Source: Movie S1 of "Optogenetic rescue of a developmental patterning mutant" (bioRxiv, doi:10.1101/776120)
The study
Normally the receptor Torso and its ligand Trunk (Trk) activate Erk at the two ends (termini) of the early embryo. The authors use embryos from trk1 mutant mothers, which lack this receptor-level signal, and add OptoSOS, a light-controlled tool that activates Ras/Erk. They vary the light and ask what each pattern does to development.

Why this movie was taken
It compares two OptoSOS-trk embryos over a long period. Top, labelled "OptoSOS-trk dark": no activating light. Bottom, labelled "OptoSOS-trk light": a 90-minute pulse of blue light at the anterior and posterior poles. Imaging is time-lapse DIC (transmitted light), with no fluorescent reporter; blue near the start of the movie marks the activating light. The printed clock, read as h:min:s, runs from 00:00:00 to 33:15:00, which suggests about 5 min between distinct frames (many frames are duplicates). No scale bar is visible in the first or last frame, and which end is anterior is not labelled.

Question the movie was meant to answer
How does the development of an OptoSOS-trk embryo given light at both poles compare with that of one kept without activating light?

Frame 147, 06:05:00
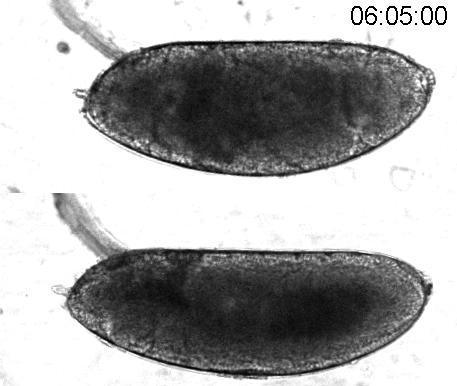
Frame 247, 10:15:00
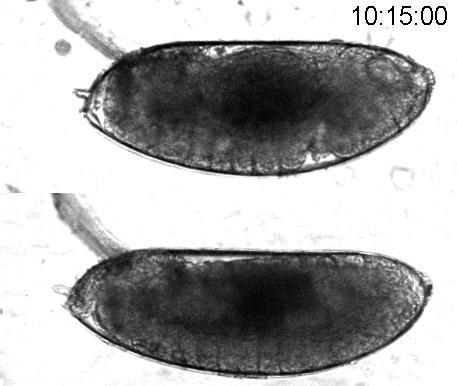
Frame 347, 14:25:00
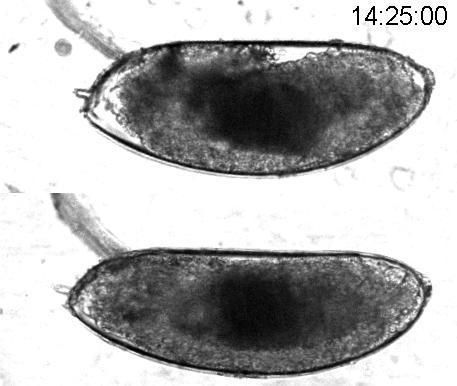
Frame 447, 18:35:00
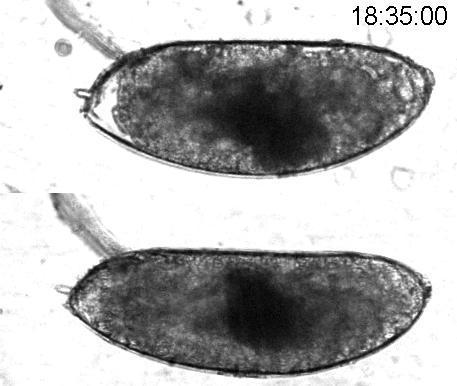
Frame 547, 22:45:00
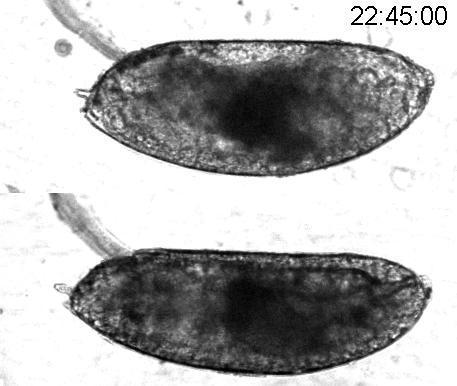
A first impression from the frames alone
The unlit embryo keeps the lit embryo's timetable although its anatomy has failed. Seen: the dark embryo makes its fastest mid-embryonic rearrangement at about 08:00-08:40, as the lit germ band starts to retract (08:10-08:50). Both embryos begin jerking within about half an hour of each other near 19:00. Established: segmentation, hormone timing and muscle differentiation are largely set outside the terminal system. Inference: the tissues run on body-wide or cell-autonomous timers that do not check whether earlier steps, such as posterior invagination or normal germ-band extension, succeeded. This would separate developmental timing from developmental geometry.

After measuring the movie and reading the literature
Malformed fly embryo starts moving on schedule
In one pair of fly embryos, the one lacking its end-patterning signal began late body movements at about the same time as its light-rescued partner, but its mid-development tissue movement ran about an hour early, so the claimed shared timetable holds for only one of the two events.

There is one embryo per condition, so no cohort test was possible, and of the two coincidences proposed one holds and one fails when like is compared with like.

The first reader proposed that an unlit trk embryo keeps the timetable of its light-rescued partner although its anatomy has failed: a rearrangement near 08:00-08:40, then body movement near 19:00. The embryos start close together, with gastrulation folds 5-10 minutes earlier in the dark one.

The late coincidence holds. Jitter rises and stays up from 19:00 in the dark embryo and 19:05 in the lit one at a 5-MAD cut. Onsets lie within 30 minutes in 12 of 15 metric-threshold combinations; of the other three, one differs by 35 minutes, one by two hours and one gives no dark onset. Shell and debris hardly move, so stage shake is not the cause. Five-minute sampling cannot show twitches; calling this muscle contraction is inferred from stage. The match is at onset only: the lit embryo later has quiet spells and hatches, the dark one neither.

The mid-embryonic coincidence does not hold as stated. There is a brief burst in the dark embryo at about 08:20, and speed peaks of the two embryos do fall within ten minutes, but the burst closes a longer movement. Anterior flow of ventral tissue peaks at 07:05 dark and 08:10 lit. The curves match best at a 65-minute shift (r = 0.89) and not unshifted (r = 0.03). Six of seven dark blocks with clear flow peak before all five clearly flowing lit blocks. The dark cleft halts near 08:00-08:30, the lit marks near 10:00. Published variation for retraction is 3.7-5.0%; the gap, about 17% of the interval, is some 2.4-3.3 SD for a pair, if the two movements are homologous. That is not established: the dark movement may be a truncated retraction or relaxation of the buckled germ band that the paper describes.

Seen: movement onset was not delayed in this one malformed embryo, and its ventral flow was early. Untested: why. That trunk muscle and nerve differentiation do not wait for gastrulation is a likely cause, not a shown one. A single timer governing both events is not supported by this pair.

Figure 3 and the text passages read report rescue, failed gastrulation and cuticles, not timing. Seven-segment dark cuticles already imply that late differentiation proceeds. Landmark timing is well studied, and twitching despite failed tracheae is reported. The late result is a new case of a known kind. Movie S2 ends too early to test it.

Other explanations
(a) One body-wide timer sets both events. For: late onset matches and the brief speed peaks coincide. Against: ventral flow is about 65 min apart, or 55 min after the gastrulation offset, about 17% of a 5.5 h interval; published variation for retraction is 3.7-5.0%, so a difference between two embryos this large is about 2.4-3.3 SD, if the movements are homologous and the temperature (not found in the parts read) is comparable. Likelihood 0.1.
(b) The dark embryo runs a true retraction programme on a shorter germ band and finishes sooner. For: same sign of ventral motion, dorsal tissue moves posteriorly at 08:00-08:30, grooves appear afterwards. Against: the onset is earlier too, not just the end. Likelihood 0.5.
(c) Passive unbuckling unrelated to retraction. For: a cleft is at its centre and the dorsal burst is abrupt. Against: flow spans 6 of 7 ventral blocks. Likelihood 0.35.
(d) The dark embryo ran about 1 h ahead in mid-embryogenesis and the lit one caught up. For: grooves look earlier. Against: needs compensation by 19:00. Likelihood 0.15 (can co-occur with b).
(e) Shared stage or focus disturbance at 19:00. Against: still controls. Likelihood 0.03.

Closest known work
Nearest: PMC6073635 (opened, passages): times retraction, head involution, muscle twitching and other landmarks from the cephalic furrow, n = 80 at 21 C and 98 at 25 C; retraction CV 3.7% and 5.0%. Same landmarks; no patterning mutant in the passages read. PMC4670008 (opened, passages): low oxygen dissociates landmark timing, many embryos halt in retraction, and embryos whose trachea fails generally form functional muscle with some twitching. Same kind of separation of anatomy from muscle activity; the cause differs. PMC3998915 (opened, passages): 36 landmarks scale together with temperature; says there is no direct evidence for a clock. PMC11175612 (opened, passages): disorganised movement begins at about 16 h after egg laying; wild type and a microRNA mutant. Left as new: movement onset and ventral flow timed in one terminal-signal-deficient embryo beside one rescued embryo.

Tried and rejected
Whole-image frame differences were too noisy, and optical flow gave unstable spikes. A phase-correlation call failed on an argument and was replaced by windowed block cross-correlation. A first rim kymograph script failed and was replaced. A segment-spacing power ratio was too irregular to time groove formation, so groove times are by eye only. Synchronous movement bursts between the embryos were tested and not supported.

